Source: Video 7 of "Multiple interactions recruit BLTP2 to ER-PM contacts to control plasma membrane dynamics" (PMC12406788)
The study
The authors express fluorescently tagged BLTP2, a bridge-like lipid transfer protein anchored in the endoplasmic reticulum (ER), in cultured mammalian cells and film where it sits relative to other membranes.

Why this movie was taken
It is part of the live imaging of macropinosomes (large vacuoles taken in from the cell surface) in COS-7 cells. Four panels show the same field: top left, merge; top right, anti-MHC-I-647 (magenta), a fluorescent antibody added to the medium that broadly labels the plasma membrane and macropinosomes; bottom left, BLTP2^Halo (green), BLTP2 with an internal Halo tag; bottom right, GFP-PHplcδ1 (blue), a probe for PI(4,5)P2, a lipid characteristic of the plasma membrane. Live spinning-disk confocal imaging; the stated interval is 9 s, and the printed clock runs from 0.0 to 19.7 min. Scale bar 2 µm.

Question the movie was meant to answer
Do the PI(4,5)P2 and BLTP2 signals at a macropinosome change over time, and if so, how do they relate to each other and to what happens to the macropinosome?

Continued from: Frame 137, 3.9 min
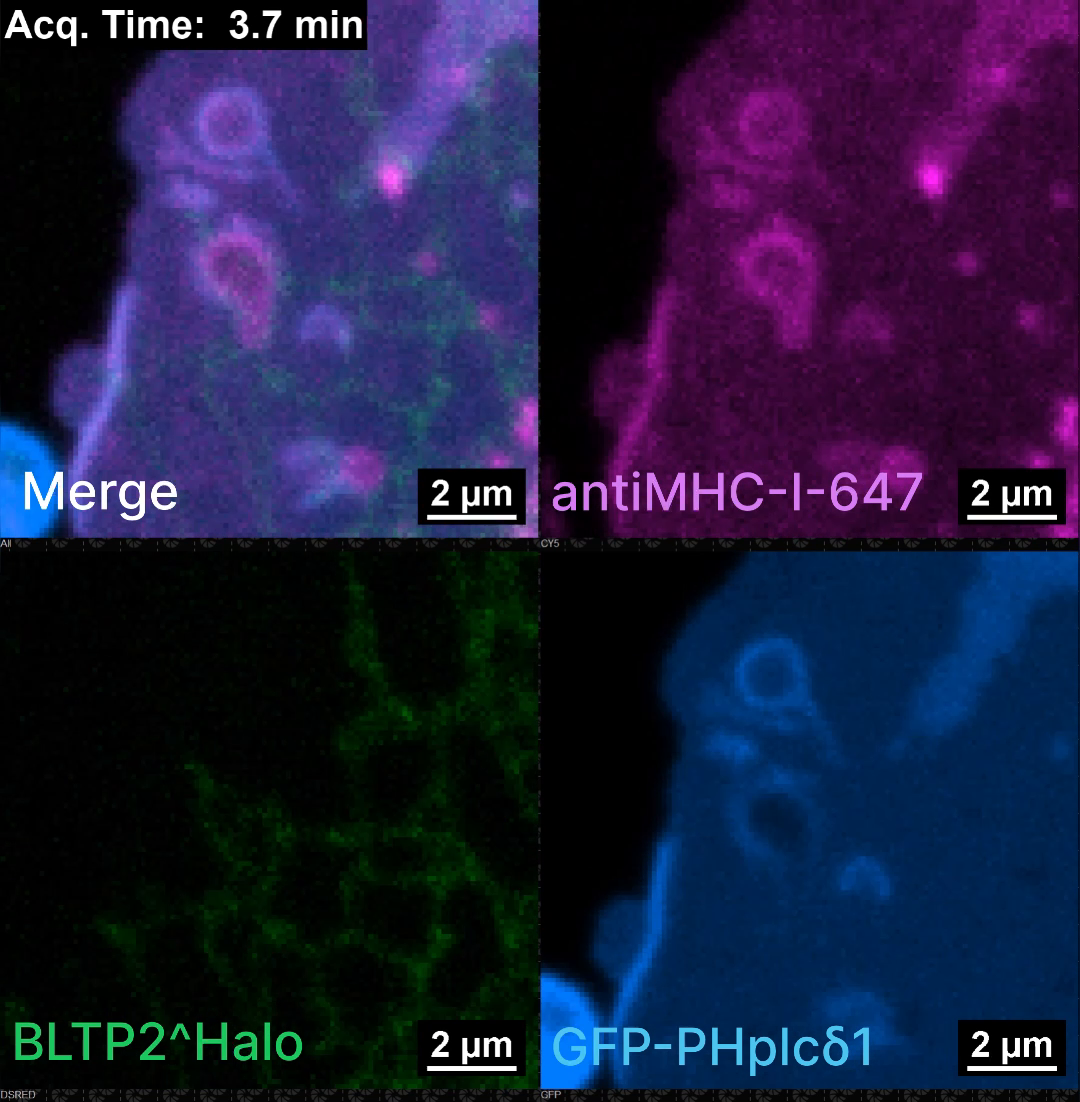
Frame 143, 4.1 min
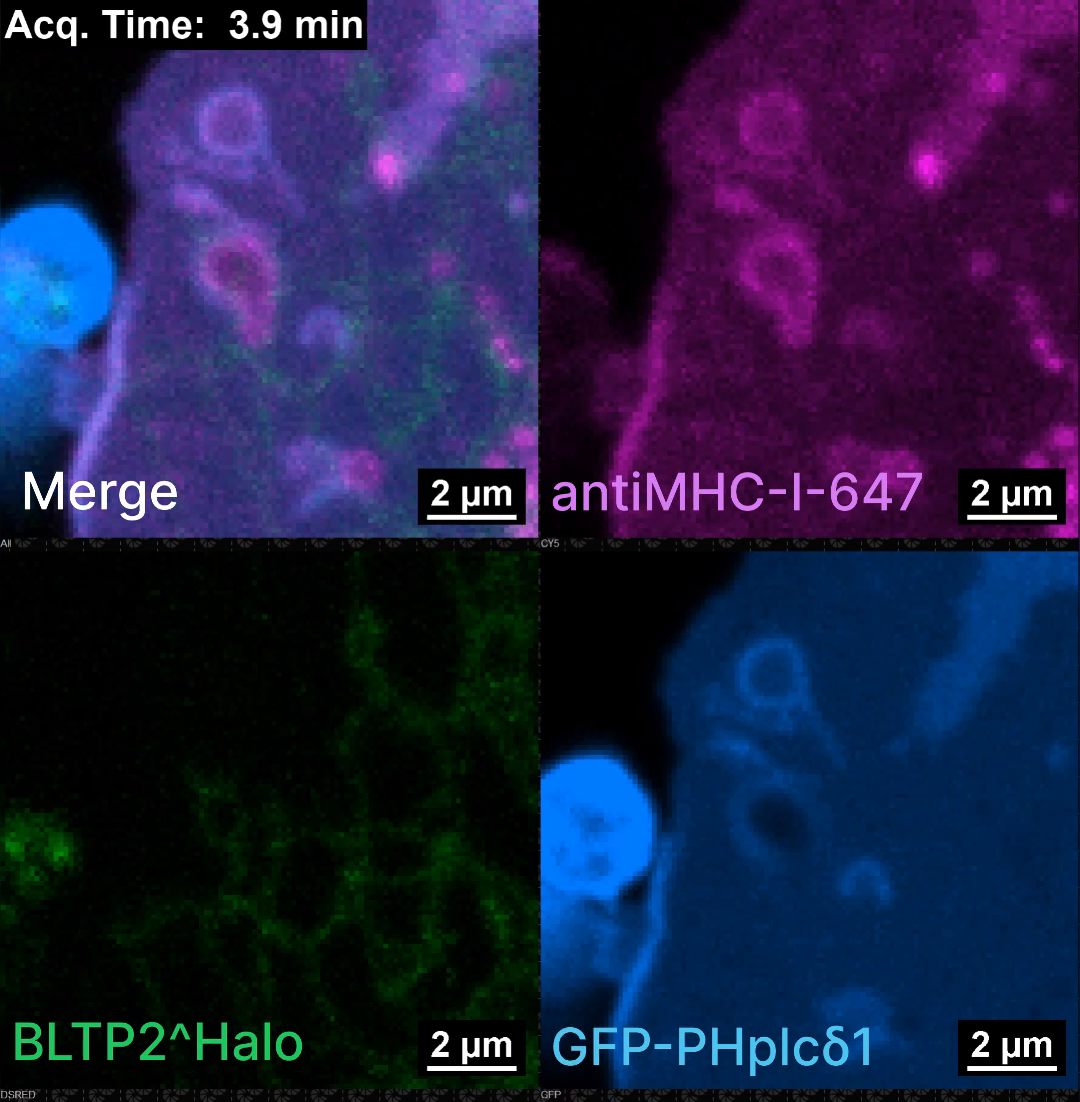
The lower vacuole continues past its PI(4,5)P2-rich stage without visibly gaining BLTP2. In this 9 s step (3.7 to 3.9 min on the printed clock), PHplcδ1 stays a faint, diffuse halo while anti-MHC-I still marks the body and tail; the upper vacuole keeps its crisp ring. The persistence of both states argues that the loss is specific to one vacuole rather than a single-frame focus artefact. The fold in the cleft now reaches the lower vacuole's top, so PHplcδ1 there may be ruffle membrane rather than returning PI(4,5)P2. An ER strand carrying BLTP2 passes near the tail tip, but it still looks like ordinary network, not a coat.

Outside the margin, a rounded body rich in PHplcδ1, previously at the field's corner, moves up beside the cell in one step. Its bright interior, dark inclusions and BLTP2 puncta suggest a cytoplasm- and ER-containing bleb or fragment from an expressing cell; its BLTP2 is not macropinosome recruitment.

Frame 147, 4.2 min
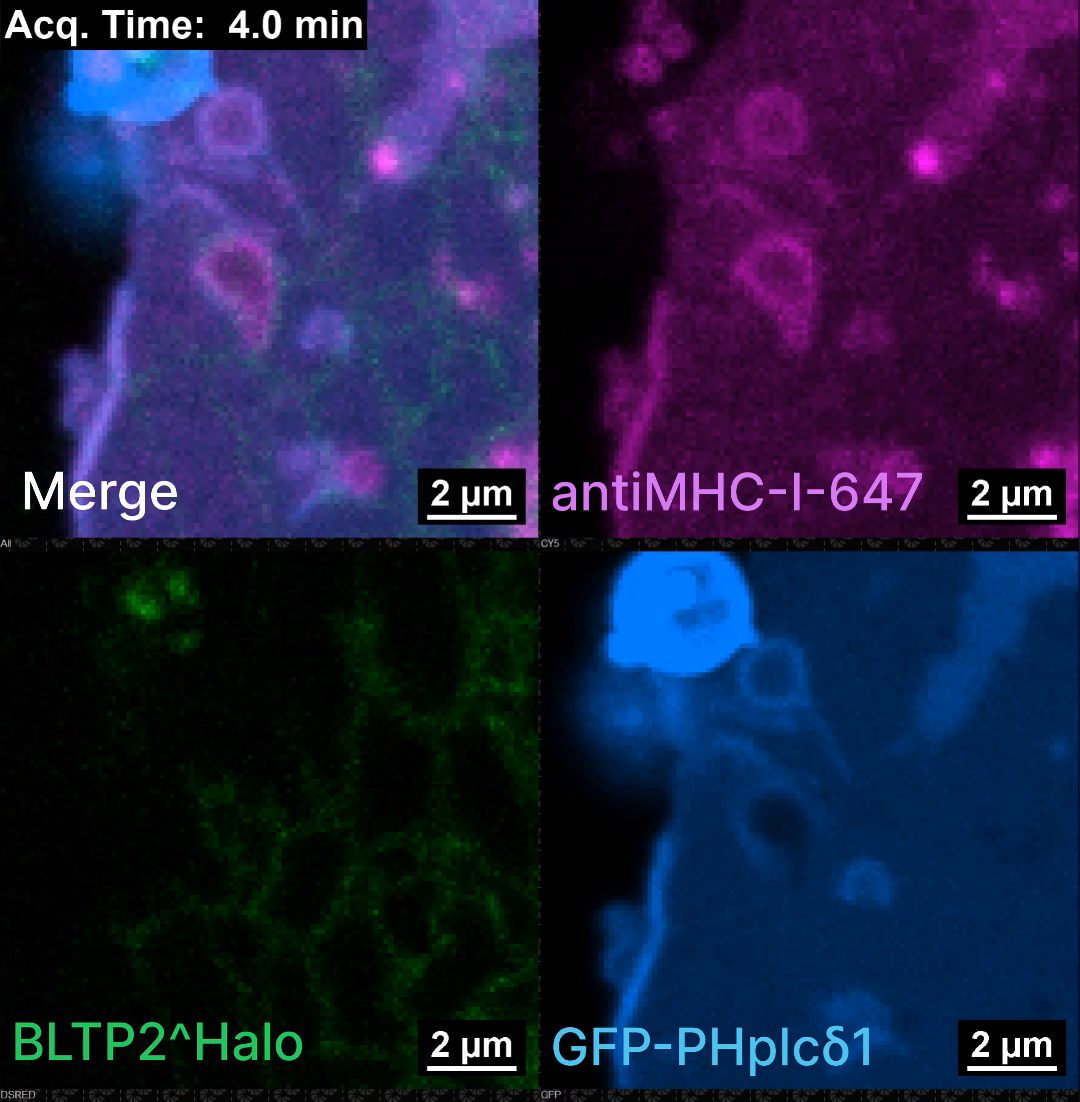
The lower vacuole stays in its PI(4,5)P2-poor state: PHplcδ1 is only a faint, incomplete halo, about a tenth above the cytosolic level, around a dark lumen, while anti-MHC-I still outlines its body and tail. BLTP2-bearing ER passes its flank without forming a clear coat. The upper vacuole keeps a closed PHplcδ1 ring of nearly unchanged brightness. It only looks duller because glare from the bright body beside it lowers the contrast, so its PI(4,5)P2 loss has not visibly begun.

The ruffle fold in the cleft spreads from a compact MHC-I-rich patch into a thin arch above the lower vacuole, probably through continuing actin turnover.

The bright body travels about 5 µm along the margin in one step, carrying its BLTP2 puncta and MHC-I-positive vesicles. The cell edge does not follow, which favours a detached or loosely tethered cell fragment over a bleb of this margin.

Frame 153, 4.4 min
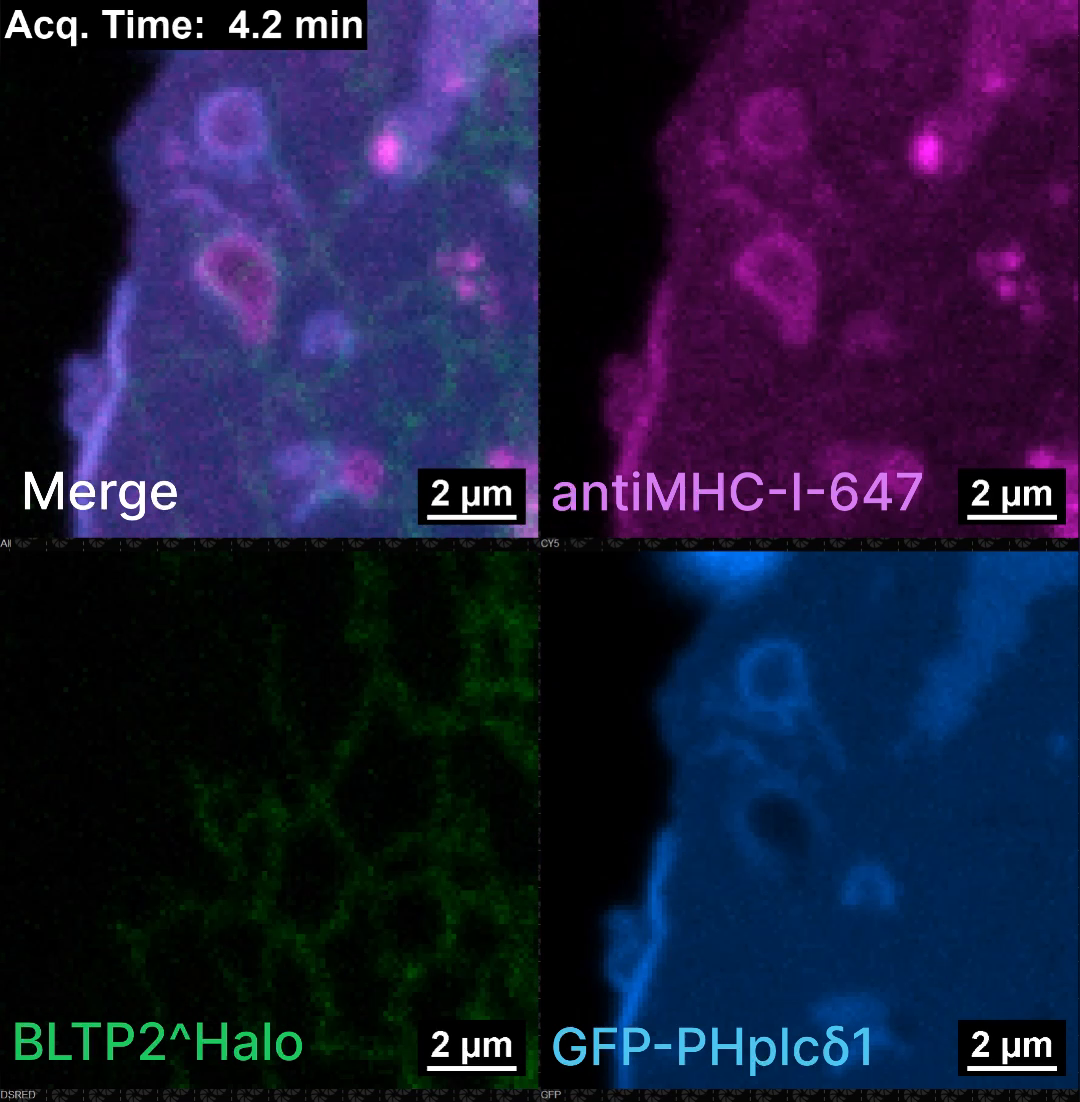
The two vacuoles remain at different stages. In this 9 s step (4.0 to 4.2 min on the printed clock), the upper one keeps its crisp PHplcδ1 ring. The lower one has only a diffuse PHplcδ1 halo, while anti-MHC-I still outlines its teardrop.

The ER is reaching further into the margin: a faint BLTP2-bearing strand now runs beside the upper vacuole, and another links the deeper network to the lower vacuole's flank. BLTP2 segments on both sides of the lower vacuole hint at a partial outline, which could be early contact. They still resemble ordinary ER branches, so recruitment is not established.

The bright body has almost left the field, taking its BLTP2 puncta with it and leaving the cell edge intact, as expected of a separate fragment. Deeper in the cell, an arc-shaped MHC-I endosome has become a cluster of puncta, through fission, rearrangement or rotation.

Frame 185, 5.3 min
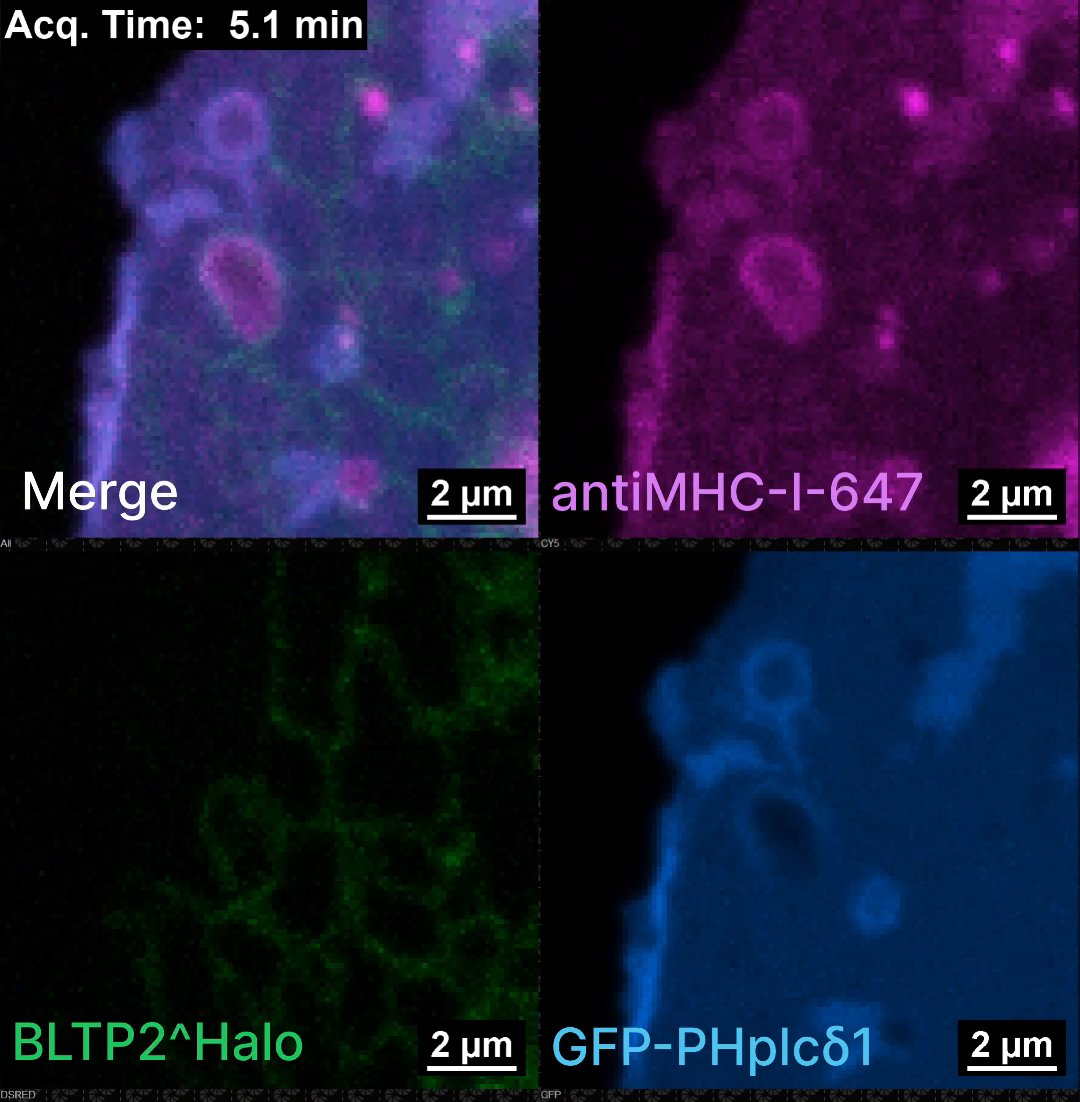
The ER is wrapping the lower vacuole after nearly all of its PI(4,5)P2 has gone. The BLTP2-bearing segments beside it at 4.2 min join by 4.7–5.1 min (printed clock) into a thin, nearly closed loop following its anti-MHC-I contour. The loop is no brighter than nearby ER, and the BLTP2 signal around the vacuole is no higher than a minute earlier, so this is ER geometry without visible BLTP2 enrichment. PHplcδ1 is now within about 5% of the cytosolic level, so its faint halo reports little lipid. The tail shortens into the body, leaving an oval, perhaps as membrane tension rounds it.

The upper vacuole still has its PHplcδ1 ring, which only begins to slip at about 5.1 min, while a BLTP2 strand passes its flank without encircling it. PI(4,5)P2-rich and PI(4,5)P2-poor vacuoles thus both lack BLTP2 enrichment here.

The cleft fold thickens into a PHplcδ1-rich band as the margin notches there, probably renewed ruffling. Deeper, a small PHplcδ1-positive cup becomes a ring, with MHC-I puncta arriving by 5.0 min; it may be another forming vacuole meeting endosomes.

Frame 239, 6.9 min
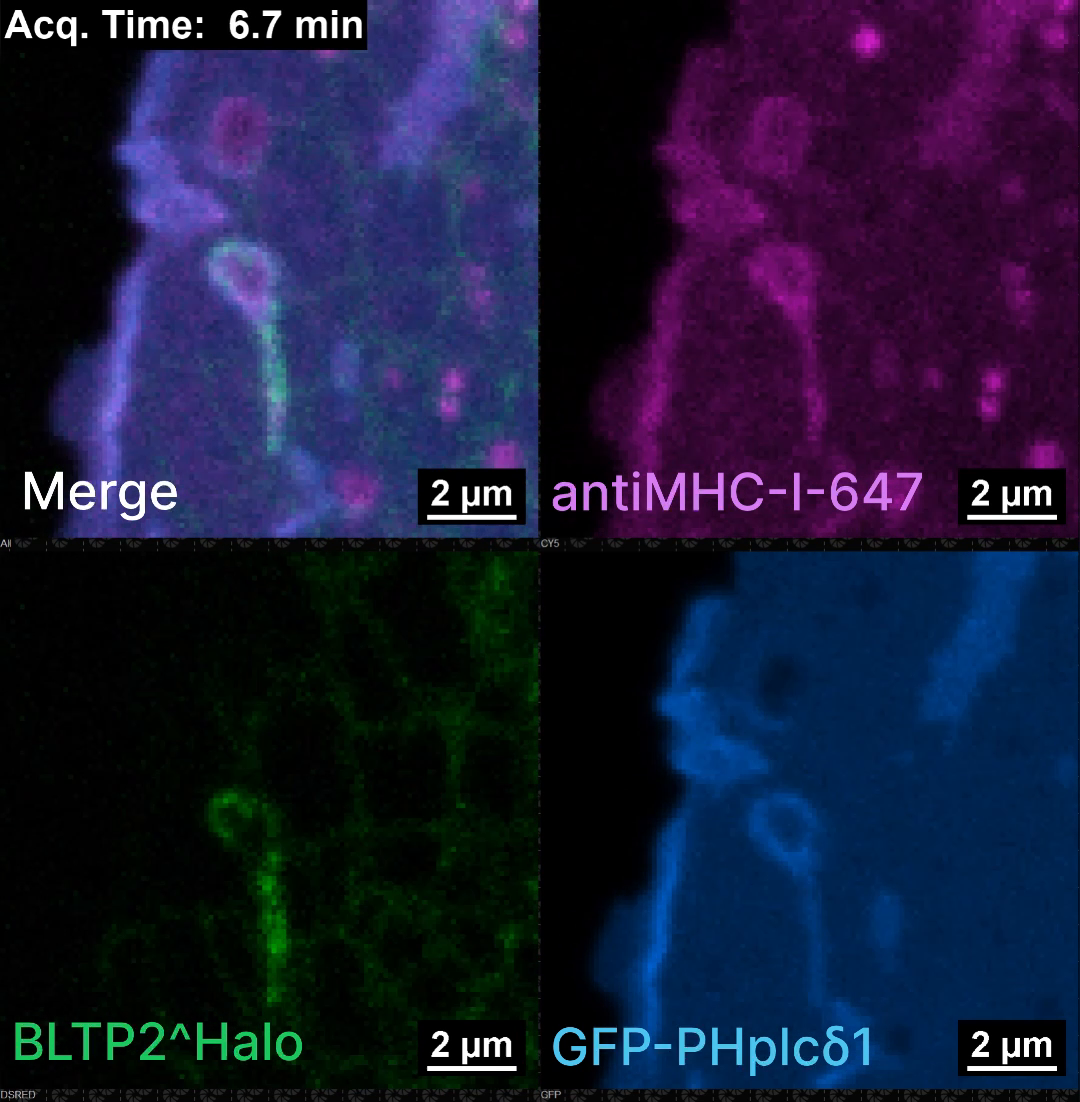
The lower vacuole abruptly regains PI(4,5)P2, tubulates and then recruits BLTP2, probably because it has fused with the plasma membrane. Its PHplcδ1 is at the cytosolic level at 5.4 min (printed clock) and a full ring 9 s later, at 5.6 min, whereas the loss took about two minutes. So fast a return around the whole anti-MHC-I contour fits lipid flowing in through an opening better than kinases rebuilding it, although no opening is visible. In a related movie of this study a vacuole also regains PHplcδ1 within seconds, then tubulates and takes up a plasma-membrane dye. From 5.7 min the body shrinks and sends out a tubule positive for both markers, growing about 1 µm per 9 s.

BLTP2 rises only after this: first visible on the tubule at 5.9 min, about 20 s after the PI(4,5)P2, it brightens through 6.7 min well above the surrounding ER and partly outlines the body. PHplcδ1 stays stronger on the body while BLTP2 is strongest on the tubule, so recruitment probably needs more than PI(4,5)P2, such as an adaptor or tubule curvature.

The upper vacuole does the opposite, losing PHplcδ1 gradually from about 5.1 to 6.1 min while keeping MHC-I and gaining no BLTP2, which argues against focus drift.

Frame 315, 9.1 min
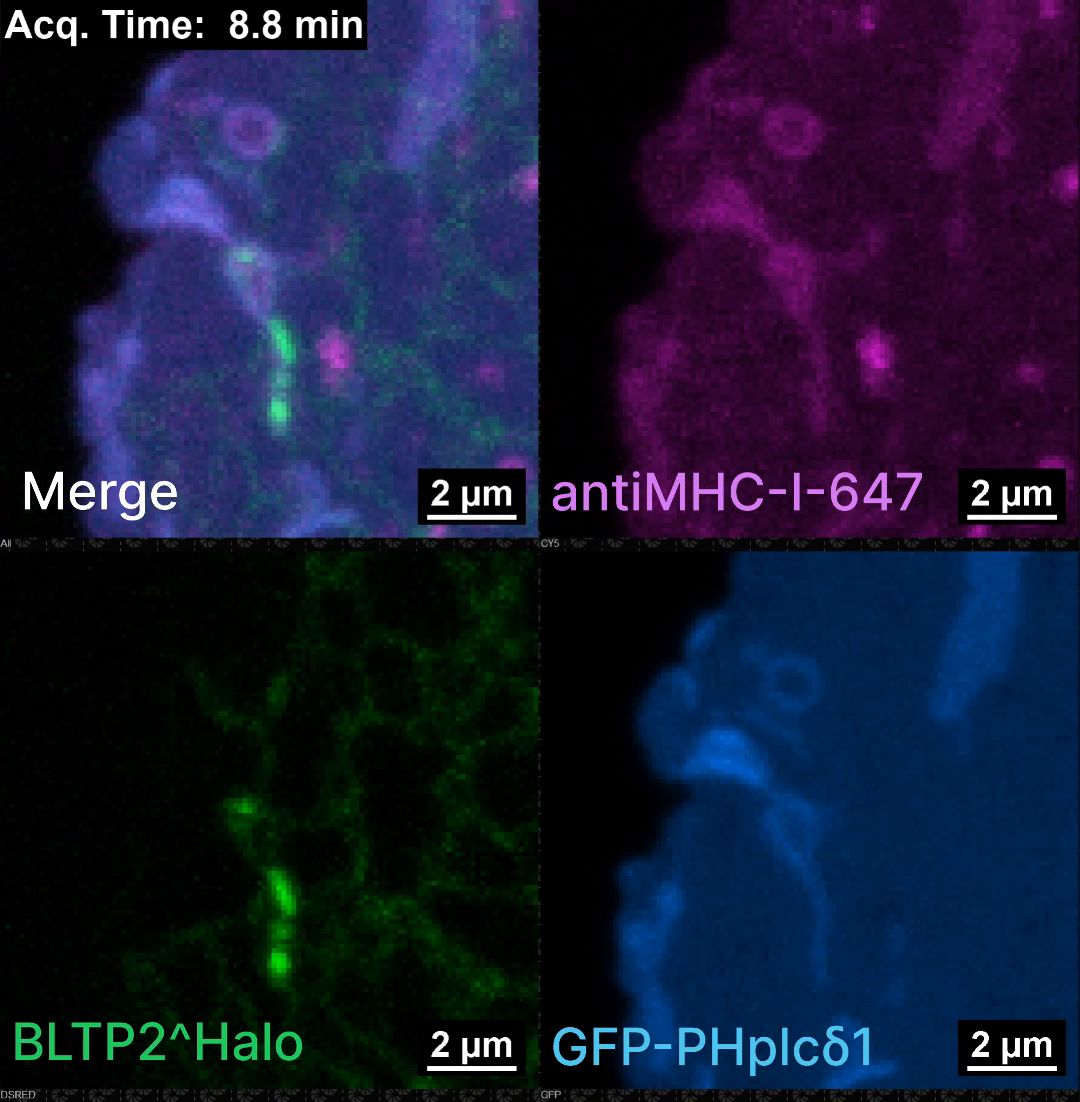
The upper vacuole now regains PI(4,5)P2 as well, and deflates as it does so. PHplcδ1 stays off its anti-MHC-I ring, leaving a dark lumen, through 8.2 min (printed clock), then returns around the whole contour by 8.4 min, to a lower level than at the start. Over about half a minute its MHC-I ring shrinks from roughly 1.0 to 0.75 µm across, more than halving its volume if it is spherical. A sudden lipid return together with fluid loss fits a brief opening to the surface better than kinase resynthesis. BLTP2 does not coat it, although an ER strand cradles its inner side, so neither PI(4,5)P2 nor a nearby ER is sufficient.

The lower vacuole keeps collapsing: its ring narrows into a small funnel, and from about 7.4 min a PHplcδ1- and MHC-I-positive fold meets it. By 8.8 min they look continuous, which suits fusion with the surface, though overlap is possible. Its BLTP2 coat extends nearly 4 µm at about 7.4 min, then condenses into bright segments on the tubule and a spot on the body, while PHplcδ1 remains more continuous. ER contacts are probably clustering on tubular membrane.

